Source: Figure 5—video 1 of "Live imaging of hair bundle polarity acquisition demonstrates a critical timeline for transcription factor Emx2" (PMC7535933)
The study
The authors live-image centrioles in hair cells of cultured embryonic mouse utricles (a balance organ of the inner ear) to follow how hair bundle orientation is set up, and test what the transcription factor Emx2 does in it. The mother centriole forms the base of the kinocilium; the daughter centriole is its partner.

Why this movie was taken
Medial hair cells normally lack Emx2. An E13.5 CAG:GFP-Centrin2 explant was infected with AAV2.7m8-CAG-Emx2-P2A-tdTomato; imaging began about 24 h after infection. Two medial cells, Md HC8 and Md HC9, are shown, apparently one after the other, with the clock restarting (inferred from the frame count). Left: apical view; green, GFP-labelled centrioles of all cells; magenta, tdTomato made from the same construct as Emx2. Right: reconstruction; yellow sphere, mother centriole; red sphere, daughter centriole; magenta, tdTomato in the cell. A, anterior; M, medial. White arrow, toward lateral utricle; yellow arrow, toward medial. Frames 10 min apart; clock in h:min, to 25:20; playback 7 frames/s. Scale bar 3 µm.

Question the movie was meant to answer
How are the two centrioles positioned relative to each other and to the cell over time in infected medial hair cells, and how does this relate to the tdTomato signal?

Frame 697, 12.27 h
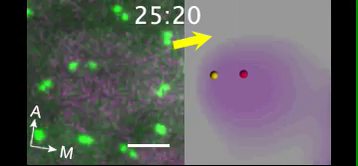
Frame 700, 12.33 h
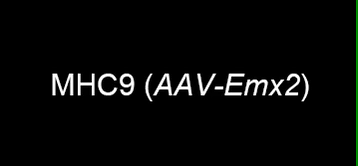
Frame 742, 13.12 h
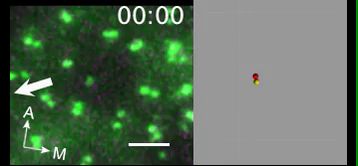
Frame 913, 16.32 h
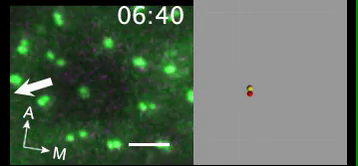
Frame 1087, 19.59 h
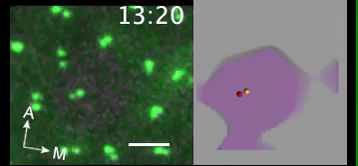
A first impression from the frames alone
A prolonged near-overlap of the two centrioles comes before the medial reversal in both cells. Seen: both pairs collapse to near-coincidence after tdTomato is reconstructed, for about 1 h in Md HC8 and over 2 h in Md HC9, then reopen on a different side. Earlier overlaps, before the reporter, were shorter (roughly 20-40 min) and did not lead to a lasting reversal. Inference: there may be a distinct collapsed state in which the lateral pull on the daughter is lost before a medial pull takes over, so she crosses close to the mother and does not orbit her at full tether length. The alternative is that the daughter moves below or above the mother, so the collapse is only apparent in projection.

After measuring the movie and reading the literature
Centrioles stack vertically before hair-cell polarity reverses
In two Emx2-infected inner-ear hair cells, the two centrioles look merged from above for one to two and a half hours before they switch sides; the authors already report this as the two lining up one above the other, and one of the two cells did the same for two hours much earlier without switching.

In a hair cell the mother centriole sits under the kinocilium and its daughter leads the way to one side. In two medial cells forced to express Emx2, the daughter changes from the lateral to the medial side. The first reader saw the pair merge just before the switch and proposed a special collapsed state. The decisive test, 3D distance through the overlap, could not be run: neither z-stacks nor source coordinates were available.

The merging is real in 2 of 2 cells. I fitted both spheres in each 10-min frame, corrected for occlusion, and scaled the reconstruction to the microscope image. Md HC8 falls from about 1.05 µm to below 0.4 µm for seven frames (21:40-22:40); Md HC9 stays below 0.4 µm for fifteen (16:30-18:50). Raw GFP spots merge in step (Spearman 0.95, 0.91).

The claimed contrast with earlier overlaps holds in only 1 of 2 cells. Md HC9 spends about two hours below 0.4 µm from 4:00 to 6:00, before its tdTomato rises, and returns to the lateral side. Elsewhere, the one other late-reversing cell, Md HC4, overlaps for nine frames. At 0.4 µm reversing cells have the longest runs; at 0.5 µm three of four non-reversing cells reach 11-13 frames, more than Md HC8 or HC4. Duration is therefore only a hint.

The collapse is probably apparent. Side views of both cells, one time each, mark the mother above the daughter, and the text calls it transient longitudinal alignment, also seen in Phase I and some Gfi1-Cre reversals. The mother is drawn on top in 15 of 15 late-overlap frames in Md HC9. Against this, the Md HC9 side view predates its long overlap, the axial blur is large, the daughter is on top in 2 of 7 Md HC8 frames, and one control cell's z-distance at times nears zero. I put stacking at about 75% and true collapse at about 15%.

Why the pair stacks is untested. A weakened lateral pull is compatible with the paper's statement that nocodazole returns early Phase II daughters to Phase I-like motion, but the nocodazole movie showed no sustained merging.

The nearest known paper is the source itself, which states, shows and draws this overlap. What remains is its measured duration and Md HC9's earlier two-hour overlap, which weakens the proposed meaning. Interest is low.

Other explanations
(1) True 3D collapse, a distinct no-pull state: about 15%. For: long low x-y separation; daughter on top in 2/7 HC8 frames; Lat HC2 z near zero at times; no z-trace to rule it out. Against: side views in 2 of 2 cells; HC9's 13-frame overlap before tdTomato did not reverse.
(2) Duration set by ordinary crossing plus random daughter motion; compatible with stacking; about 60% as the account of duration. For: 3 of 4 non-reversing cells have 11-13 frame runs at <0.5 µm; HC9's early 13-frame run; cells that change sides are selected for small separation. Against: at <0.4 µm longest runs at or before the switch (HC8 7, HC9 15, HC4 9, HC3 7) exceed those of the four others (4, 3, 4, 6), but n is small and it depends on threshold.
(3) Tracking error: about 5%. Raw GFP merges too. Red/yellow identity swap while merged cannot be excluded, since centrin labels both.
(4) Splice or display artefact: <2%.

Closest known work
PMC7535933 (source, opened): same two cells, same overlap before the switch, already read as apical-basal alignment. Left as new: only the measured durations and HC9's earlier two-hour overlap, which the text calls neither long nor early.
PMC8129141 (opened, passages): EMX2-GPR156-Gαi reversal from fixed basal-body positions; no centriole-pair dynamics in the passages read.
PMC11393834 (review, opened, passages): centriole planar polarity; cites Lepelletier 2013 on confined Brownian motion of auditory hair cell centrioles, not opened itself.
PMC5388538, PMC7806267: search results only, not opened.

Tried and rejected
Raw colour centroids overestimate separation under occlusion; replaced by the fit. Scale bar applied directly to the right panel: rejected, zooms differ. 'Earlier overlaps were shorter': fails in HC9. 'Longer than controls': holds at <0.4 µm, fails at <0.5 µm. Nocodazole as a test of 'lost pull gives collapse': Md HC12 about 3-10 px under drug with no sustained overlap, Md HC13 little changed apart from a brief dip; uncalibrated centroids, so weak. Drawing order gives the sign of z, not its size.

